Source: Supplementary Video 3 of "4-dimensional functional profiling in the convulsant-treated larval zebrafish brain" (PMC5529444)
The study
The authors image calcium across the brain of living 4-day-old zebrafish larvae, untreated or exposed to one of four convulsant drugs with different molecular targets (4-aminopyridine, pentylenetetrazole, pilocarpine, strychnine), and compare neural activity between regions and drugs. The main data come from light sheet microscopy; wide-field films like this one were used for range finding.

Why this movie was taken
It is the wide-field example for strychnine (200 µM), which mainly blocks glycine receptors. The larva (elavl3:GCaMP6s, unpigmented Casper background) expresses the calcium sensor GCaMP6s in the cytoplasm of neurons throughout the brain; fluorescence rises with calcium. It is immobilised with tubocurarine, mounted in agarose and filmed with a 10x objective under constant 490 nm light. Single panel, false colour, apparently from blue (dim) through green to red (bright); no colour key is given. No clock or scale bar is printed, the frame interval is not stated, and whether drug addition falls within the clip is unclear.

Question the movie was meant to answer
How does GCaMP6s fluorescence vary over time and across the brain in a strychnine-treated larva?

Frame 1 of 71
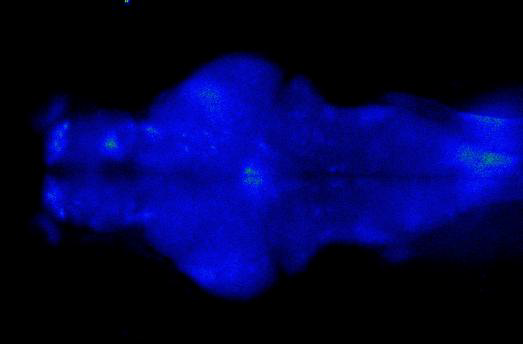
The neurons of a living 4-day-old zebrafish brain are being read through GCaMP6s, which brightens as calcium enters firing cells. From the nose backward lie the olfactory region and telencephalon, the small habenular region, the two broad optic tectal lobes, the narrow cerebellum, and the hindbrain tapering into spinal cord. Normally, glutamate-driven excitation is held in check by GABA throughout the brain and by glycine, which is especially important in hindbrain and spinal cord. There, glycine receptors pass chloride to restrain motor and premotor circuits and to keep left and right sides alternating. Strychnine blocks these receptors, so the test is where, and how synchronously, activity escapes when that brake is lost. Tubocurarine blocks the neuromuscular junction, so neural discharge should not become movement.

At this moment the brain shows no generalised discharge: most neurons give a low, fairly even signal. Modestly brighter patches occur in the olfactory region, one telencephalic hemisphere, one tectal lobe, the midline at the back of the tectum, and the hindbrain–spinal junction. The one-sided patches may reflect local activity, but wide-field light sums all depths, so a single frame cannot separate activity from dense sensor expression or slight tilt. Whether strychnine is already acting is unknown.

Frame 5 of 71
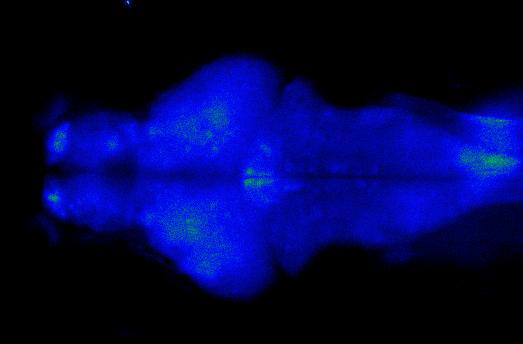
Groups of neurons in the optic tectum are firing in brief, local bursts, while the rest of the brain stays without a generalised discharge. The active patch shifts: the lateral focus in one lobe fades as the opposite lobe lights up, both quieten, then a strong focus flares at the front of the first lobe alongside a diffuse patch in the other. That focus is gone by the next frame, leaving broader, weaker activity in both lobes. Such turnover means the tectal patches reflect changing calcium, not uneven expression or tilt.

In other larval work, tectal neurons form spontaneous local assemblies (PMC6021757), and the constant 490 nm light may also drive them through the retina. However, the study's untreated larva, filmed under the same light, shows no tectal flares this strong, so light or ordinary spontaneous activity is probably not the whole explanation; one animal cannot settle it. Surviving GABA inhibition probably keeps each burst confined. The telencephalic patch barely changes overall and the midline cluster behind the tectum brightens. The hindbrain and its spinal junction edge upward without a burst, so a hindbrain discharge is not yet evident.

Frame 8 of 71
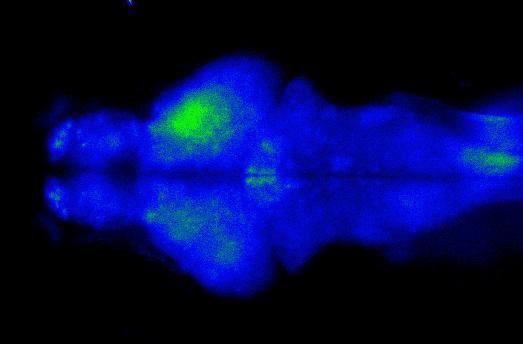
Neurons in the front-central part of one tectal lobe fire together in a strong burst, while the opposite lobe joins only weakly. Both lobes first brighten modestly and level off; the strong focus then appears within a single frame and grades into a dimmer surround. The wide area suggests that many cells and their processes were recruited together, probably through recurrent glutamatergic excitation, although scattered light in wide-field imaging enlarges its apparent size. GCaMP6s typically takes a second or so to decay, so the earlier burst's disappearance by the next frame suggests rather widely spaced frames, too coarse to show where this burst began or whether it spread.

The unequal response suggests that inhibition still limits recruitment of the other lobe. Beneath the burst, a slower change is under way: the midline cluster, lateral cerebellum, telencephalon and hindbrain all brighten gradually from frame to frame, with no burst of their own. A rise shared by so many regions could reflect slowly mounting excitability as drug takes effect, but light exposure or settling of the tissue could contribute. No sudden hindbrain discharge has yet appeared.

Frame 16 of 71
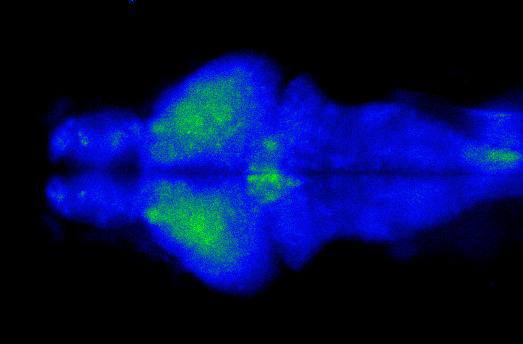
Tectal activity is becoming more bilateral. The strong one-sided burst has gone by the next frame, replaced by weaker lateral patches in both lobes. After a quieter spell, a new focus flares further back in the first lobe, the opposite lobe flares as that one dips, both then fire together, and they settle into broad, raised calcium. Differing sites suggest that several assemblies are being recruited, rather than one repeating focus. Commissural links or shared retinal drive from the 490 nm light could pair the lobes; weakened inhibition is possible but unproven.

The midline cluster behind the tectum builds more smoothly, mostly on one side of the midline, with a small extension pointing back into the cerebellum, and then levels off. These are probably medial cerebellar neurons firing more persistently, although slight tissue drift could contribute. The build-up is not theirs alone: the tectum's resting level and the lateral cerebellum also creep upward. The hindbrain shows no burst, and its spinal junction dims slightly, so a discharge released by glycine receptor block is still not evident.

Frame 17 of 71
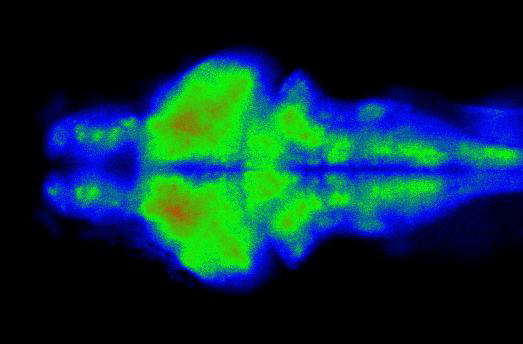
The brain now enters its first generalised discharge: within one frame interval, neurons on both sides fire together from tectum through cerebellum to hindbrain. Both tectal lobes rise almost throughout, most strongly toward their front. The midline cluster becomes broad and paired, and matching groups light up further out in the cerebellar region. In the hindbrain, paired medial columns and smaller lateral groups appear where no burst was seen before, and the front hindbrain rises most steeply, to more than twice its level one frame earlier. The telencephalon brightens on both sides with a few compact foci, and the streak at the spinal junction brightens too, so the event probably reaches the cord.

The mirror-image pattern points to shared drive through commissural and long-range excitatory pathways. Loss of glycinergic inhibition could help hindbrain circuits on both sides fire together; zebrafish embryos given strychnine, or lacking working glycine receptors, contract both sides at once when touched (PMC7438329, PMC4925712). Pairing alone is not proof, because the study's untreated larva also shows one brief paired hindbrain and cerebellar event. Its tectum hardly joins, though, so the size and reach of this discharge are what suggest abnormal excitability. A strong sensory response remains possible, and the origin is hidden between frames. The brain's outline shifts slightly, too little to explain the calcium rise.

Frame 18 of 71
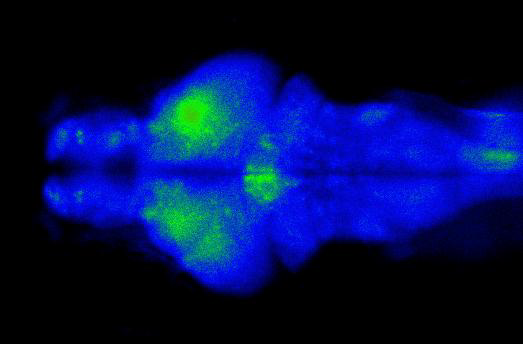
The generalised discharge has already ended: the cerebellar groups away from the midline and the paired hindbrain columns have returned to a low, nearly even signal within one frame interval. These neurons therefore fired together only briefly, without entering sustained seizure activity. Calcium-activated potassium currents, synaptic depression and GABA inhibition, which strychnine largely spares, probably helped stop them, while pumps cleared the calcium.

Recovery is uneven. The front-central tectum of the first lobe keeps a compact focus, while the opposite lobe, where the discharge peaked highest, retains only a weaker, diffuse patch. Uniform sensor decay would not reverse that ranking, so the focus probably reflects continued or renewed local firing. The midline cluster shrinks to its lopsided form with the backward extension, consistent with persistent medial cerebellar activity. The spinal junction falls back with the hindbrain but keeps its standing bright streak on one side, so a brief transient was probably riding on a steady background. One brief event cannot yet distinguish strychnine-driven disinhibition from a sensory response.

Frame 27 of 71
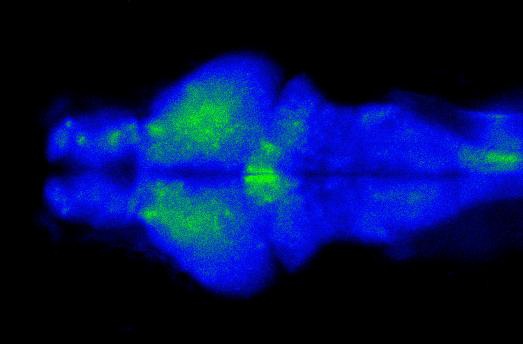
The brain does not repeat its generalised discharge, and the tectum returns to local bursts that switch sites and sides. The focus left in the first lobe fades and spreads out, while the opposite lobe fires a small burst near its rear outer edge. That burst is gone when neurons at the front of the same lobe flare strongly. Both lobes then settle into broad, moderate calcium with smaller fluctuations. This turnover suggests that assemblies fire and fall silent separately, probably through adaptation and surviving GABA inhibition, with no single focus driving the tectum.

The cerebellum changes more steadily. Lateral neurons on the first lobe's side stay modestly raised over several frames, their counterparts rise more weakly, and a small group beside the midline cluster brightens. Cerebellar excitability may be building again, as it did before the discharge, but this does not show that another is coming. The hindbrain stays low and the spinal junction steady, so any loss of glycinergic restraint is not producing continuous firing there.

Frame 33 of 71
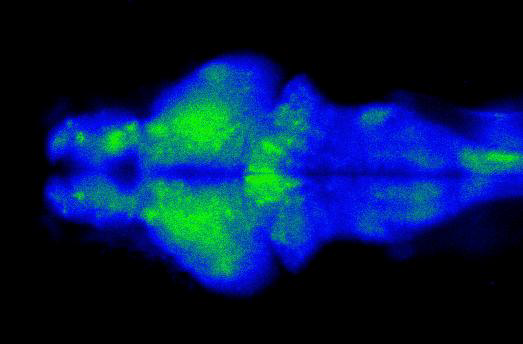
A second widespread activation now recruits neurons on both sides of the brain, more weakly than the first discharge. For several frames both tectal lobes only fluctuated around moderate calcium, while both telencephalic hemispheres rose briefly and faded. Then, within one frame interval, both lobes brighten broadly, cerebellar neurons join on both sides, and the rear hindbrain rises modestly in patches either side of the midline, with a slight brightening at the spinal junction. The front hindbrain stays low, so a change in illumination is unlikely.

The telencephalon takes part clearly: a compact group at the back of one hemisphere flares while the other rises diffusely. Long-range excitatory pathways probably link these regions, with strychnine perhaps making hindbrain recruitment easier, though shared sensory drive could also do this. The lateral cerebellum showed no steady climb beforehand, which weakens the idea that its build-up predicts a discharge. Sparse sampling may have caught this event rising or decaying, so its true peak is unknown.

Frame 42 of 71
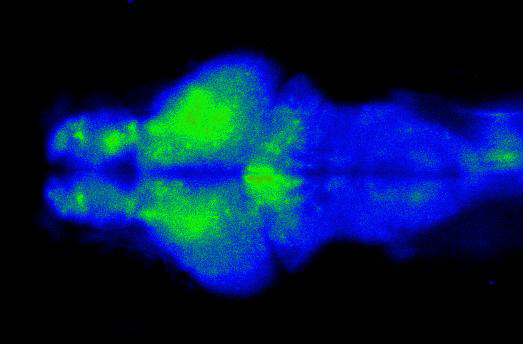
The widespread activation subsides, then hindbrain neurons on both sides rise together once more while the tectum hardly changes. In this brief recurrence, paired medial columns and lateral groups in the rear hindbrain brighten, the lateral cerebellum joins a little, and the signal at the spinal junction brightens into a streak; all fall back by the next frame. The cord therefore seems to take part in hindbrain events again. Reduced glycinergic restraint could favour such bilateral firing, but the study's untreated larva shows a similar one-frame, paired rear hindbrain event, so its presence here is not evidence of drug action by itself.

The tectum keeps alternating. One lobe bursts and fades, later flares at its front, then weakens as the opposite lobe fires a strong, broad burst. Adaptation in one assembly and inhibition between lobes could produce this switching. The forebrain meanwhile becomes more active: both telencephalic hemispheres climb just after the hindbrain event, with a posterior group brighter on the side now bursting. The medial cerebellar cluster ends with a brighter core, so its calcium can stay high after the hindbrain quietens.

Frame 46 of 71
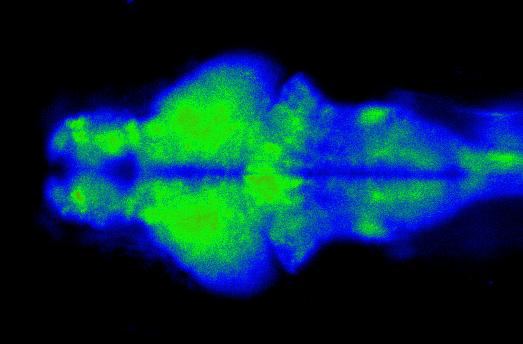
A third widespread discharge recruits the brain within one frame interval, this time with clear hindbrain involvement. One tectal lobe brightens broadly while the other, already bursting, keeps high calcium as its active site moves. Cerebellar neurons rise on both sides, and the persistently active medial cluster gains a partner across the midline. In the rear hindbrain, broad medial columns and compact lateral groups light up as mirror-image pairs, while the front hindbrain rises less. The spinal junction brightens with them, supporting its participation.

The build-up was local: the first tectal burst faded and partly returned, then the opposite lobe flared at its front and in a separate rear outer focus while the hindbrain stayed quiet. The rear focus has since dissolved into broader activity. Tectal output may have triggered the discharge, but shared sensory drive could have started both. The paired hindbrain pattern closely matches the previous recurrence, and less closely the first discharge, suggesting that the same rear circuits are re-engaged. Reduced glycinergic restraint could favour this firing, though the untreated larva's paired event shows it is not required. One telencephalic hemisphere flared widely shortly beforehand; neither responds much to the discharge itself.

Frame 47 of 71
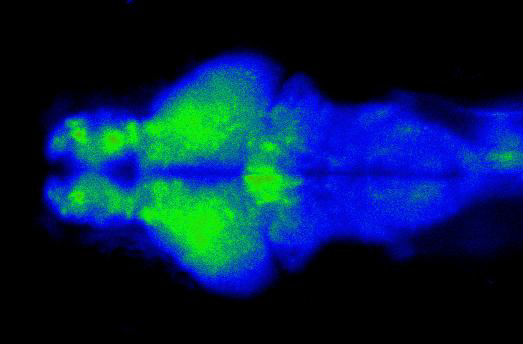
The third discharge ends within one frame interval, returning most regions to about where they stood before it. The mirror-image hindbrain columns and compact lateral groups fall to faint traces, the lateral cerebellum dims on both sides, and the spinal junction weakens and becomes more diffuse. Hindbrain neurons also dropped out this quickly after the first discharge, so even if strychnine has weakened glycinergic restraint, another brake still stops them, probably spike adaptation, synaptic depression and spared GABA inhibition.

The regions differ in what they return to. Both tectal lobes settle to the broad, high calcium they already carried one frame before the discharge, and the medial cerebellar cluster keeps its bright core while its partner across the midline shrinks. The hindbrain returns to a much lower level. Because every region carries the same sensor, this probably reflects ongoing firing in tectum and medial cerebellum, with the discharge added briefly on top. The telencephalon stays raised but nearly steady as the hindbrain rises and falls, so forebrain activity is not simply following the hindbrain discharge.

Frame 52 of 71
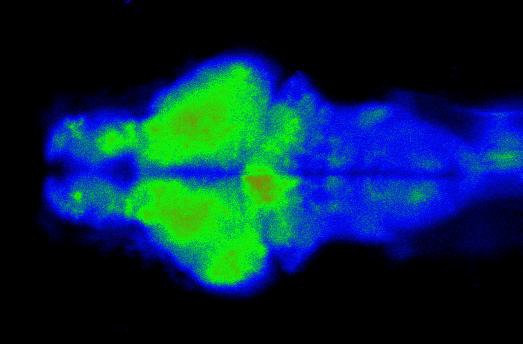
The tectum enters a strong discharge in both lobes that leaves the rear hindbrain largely behind. At first both lobes settled to moderate, fluctuating calcium, and cerebellar and hindbrain neurons rose faintly on both sides for a single frame. A compact group then flared at the rear outer edge of one lobe, on the same side as the brighter half of the medial cerebellar cluster. Within the next frame interval that focus became a broader patch and both lobes brightened widely. Local recurrent excitation may have seeded the wider burst through commissural links, but shared visual drive remains possible.

The medial cerebellar cluster rises with the tectum to its brightest core of this interval, and lateral cerebellar neurons join on both sides. Small paired groups near the midline of the front hindbrain also brighten, while the rear columns respond weakly and the spinal junction barely changes. Strong bilateral tectal firing therefore reaches the front hindbrain but is not sufficient to release the rear hindbrain event, even with strychnine presumably present. The telencephalon stays near its raised level, neither joining the discharge nor falling silent, further evidence that regional circuits are only loosely coupled.

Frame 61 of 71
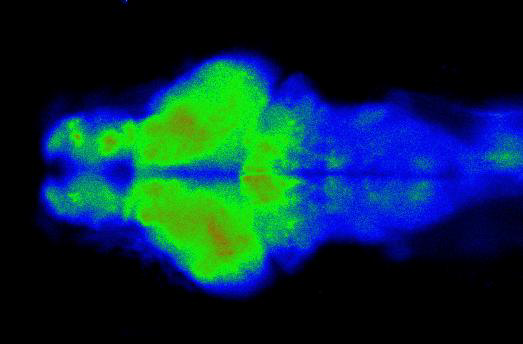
The tectum and hindbrain dissociate again. After the bilateral tectal discharge fades, hindbrain neurons on both sides rise while the two lobes carry matching central foci, and the hindbrain falls back within one frame interval. Both lobes rise somewhat in that same frame, so this event does not show a hindbrain firing without the tectum. The lobes then discharge strongly, partly fall back, and discharge again, yet the rear hindbrain hardly changes. Strong tectal firing therefore seems insufficient for hindbrain recruitment, which fits a hindbrain with some trigger of its own, possibly eased by lost glycinergic restraint.

The medial cerebellar cluster becomes more bilateral. Its partner across the midline strengthens around the hindbrain event, but stays active and grows after the hindbrain quietens, so these neurons are probably held up by local or tectal drive. The lobe beside the cluster's brighter half repeatedly flares at its rear outer edge, once before and once during the first of these broad discharges, suggesting an easily excited site there, although both lobes were already rising. The posterior telencephalic group on the opposite side also brightens with each tectal discharge, so the forebrain is loosely rejoining the tectum.

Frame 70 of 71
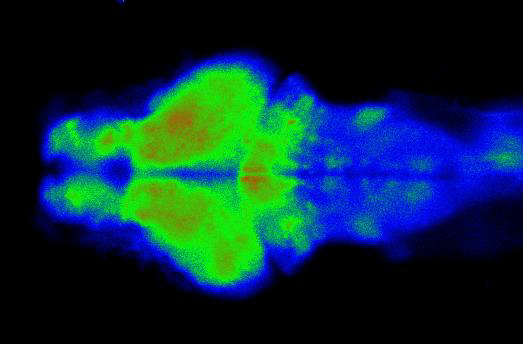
The tectum keeps re-igniting from a high level, alternating between lobes and then firing in both. The lobe beside the brighter half of the medial cerebellar cluster bursts strongly at its front, the focus weakens, and the opposite lobe then flares at its front; both settle. Another shared discharge follows, strongest in the rear-central part of that opposite lobe, with a rear outer focus in the first. After a slight dip, a compact focus at the opposite lobe's rear edge appears just before both brighten again. Rear sites on either side can therefore precede or join a wider burst, which weakens my idea of one preferred site.

The medial cerebellar partner fades, then returns as the tectum quietens. Slow sensor decay cannot explain that rise, so local excitation or another input is probably more important than simple tectal drive.

With the final discharge, lateral cerebellar neurons gain compact foci on both sides and paired lateral hindbrain groups brighten, already raised one frame earlier. The medial hindbrain columns and spinal junction barely respond. Hindbrain groups can thus be recruited selectively; lost glycinergic restraint may ease this, but spared GABA inhibition probably still limits spread. The forebrain rises modestly, more diffusely in one hemisphere.

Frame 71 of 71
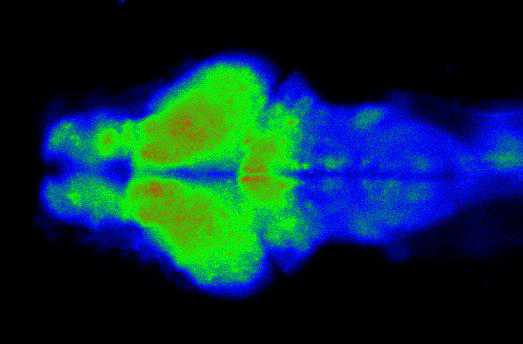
The tectum sustains its bilateral discharge, but the firing within it shifts. In the lobe beside the medial cerebellar cluster's brighter half, the rear outer focus dissolves while a compact group near the front inner edge brightens. The opposite lobe's central focus softens into broad activity. Because one site rises as another falls, the assemblies are probably turning over through recurrent excitation and adaptation, and the change is not just passive sensor decay.

The medial cerebellar cluster stays strongly active on both sides of the midline, while the lateral cerebellar foci soften. The paired lateral hindbrain groups fade, one more than the other, and the medial columns stay faint, so this selective recruitment was brief.

Across the film the resting level itself has climbed: tectum and telencephalon to roughly twice their starting signal or more, the medial cerebellum likewise, and the hindbrain mostly in the first third. On the same kind of display, the study's untreated larva rises only slightly and has no strong tectal bursts, so raised excitability under strychnine is the likelier reading, from one animal each. Larval zebrafish express glycine receptor genes in midbrain and telencephalon as well as hindbrain and cord (PMC4925712), so the drug could act there directly. The brief hindbrain events are weaker evidence, because the untreated larva has one too.

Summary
Glutamate excites neurons throughout the larval brain; GABA restrains them widely, and glycine especially in hindbrain and spinal cord. Strychnine removes the glycine brake, and GCaMP6s reports the resulting calcium. With no clock, frame numbers are the only times. Neurons began mostly quiet (frame 1), then tectal assemblies fired local bursts that changed site and side (frames 2–16) while calcium crept up across the brain. A generalised discharge recruited tectum, cerebellum, forebrain, paired hindbrain columns and the spinal junction at frame 17, and the hindbrain was quiet again by frame 18. A weaker widespread activation came at frame 33, a mainly hindbrain event at frame 39, a third discharge at frame 46 and another hindbrain event at frame 57, each of the last three lasting a single frame in the hindbrain. The tectum later discharged repeatedly in both lobes (frames 52, 59, 61, 68, 70) with little rear hindbrain response. By frame 71, the tectum and both sides of the medial cerebellar cluster were strongly active. Adaptation and spared GABA inhibition probably ended hindbrain events.

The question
The movie answers the descriptive question well, and the cause only in part. Two kinds of change overlap. First, the resting signal climbs: on the display scale the tectum rises about 2.2-fold and the telencephalon about two-fold, the medial cerebellum likewise, and the hindbrain mostly in the first third (frames 1–28). Second, brief events ride on top: shifting tectal bursts throughout, and mirror-image hindbrain events (frames 17, 39, 46, 57). The study's untreated larva, filmed the same way, rises only about 1.3-fold in the tectum and has no local tectal burst above the threshold that 29 frame steps exceed here, so sustained tectal excitation probably reflects the drug. It does show one paired, single-frame hindbrain and cerebellar event, so those events alone are not evidence of glycine block. The study's larvae given pentylenetetrazole or 4-aminopyridine also show generalised discharges, so these are not specific to strychnine. One larva per condition, unknown drug timing, an unverified common display scale, sparse frames and summed depths limit the conclusion.

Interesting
First, medial cerebellar neurons keep calcium high between discharges, initially on one side and later on both (frames 18, 52, 71). They may form a persistently excitable circuit. I am fairly sure of the persistence, less of cell identity or depth; light sheet imaging with Purkinje- and granule-cell-specific sensors would test this.

Second, tectum and hindbrain dissociate: hindbrain neurons rise while the tectum hardly changes (frame 39), and the tectum discharges strongly while the rear hindbrain stays flat (frame 59). Separate triggers are plausible, with moderate confidence, since sparse sampling could hide brief links. Fast imaging with tectal ablation or optogenetic silencing would test this.

Third, a drug known best for hindbrain and cord produces its largest lasting change further forward, in tectum, medial cerebellum and telencephalon. The rise is steady enough that chance timing of a burst cannot explain it. Glycine receptor genes are also expressed in larval midbrain and telencephalon (PMC4925712), so direct action is possible; indirect drive, light or off-target effects at this dose remain alternatives. Confidence in the trend is high and in its cause low; more larvae, eyeless controls and drug washout would separate these.

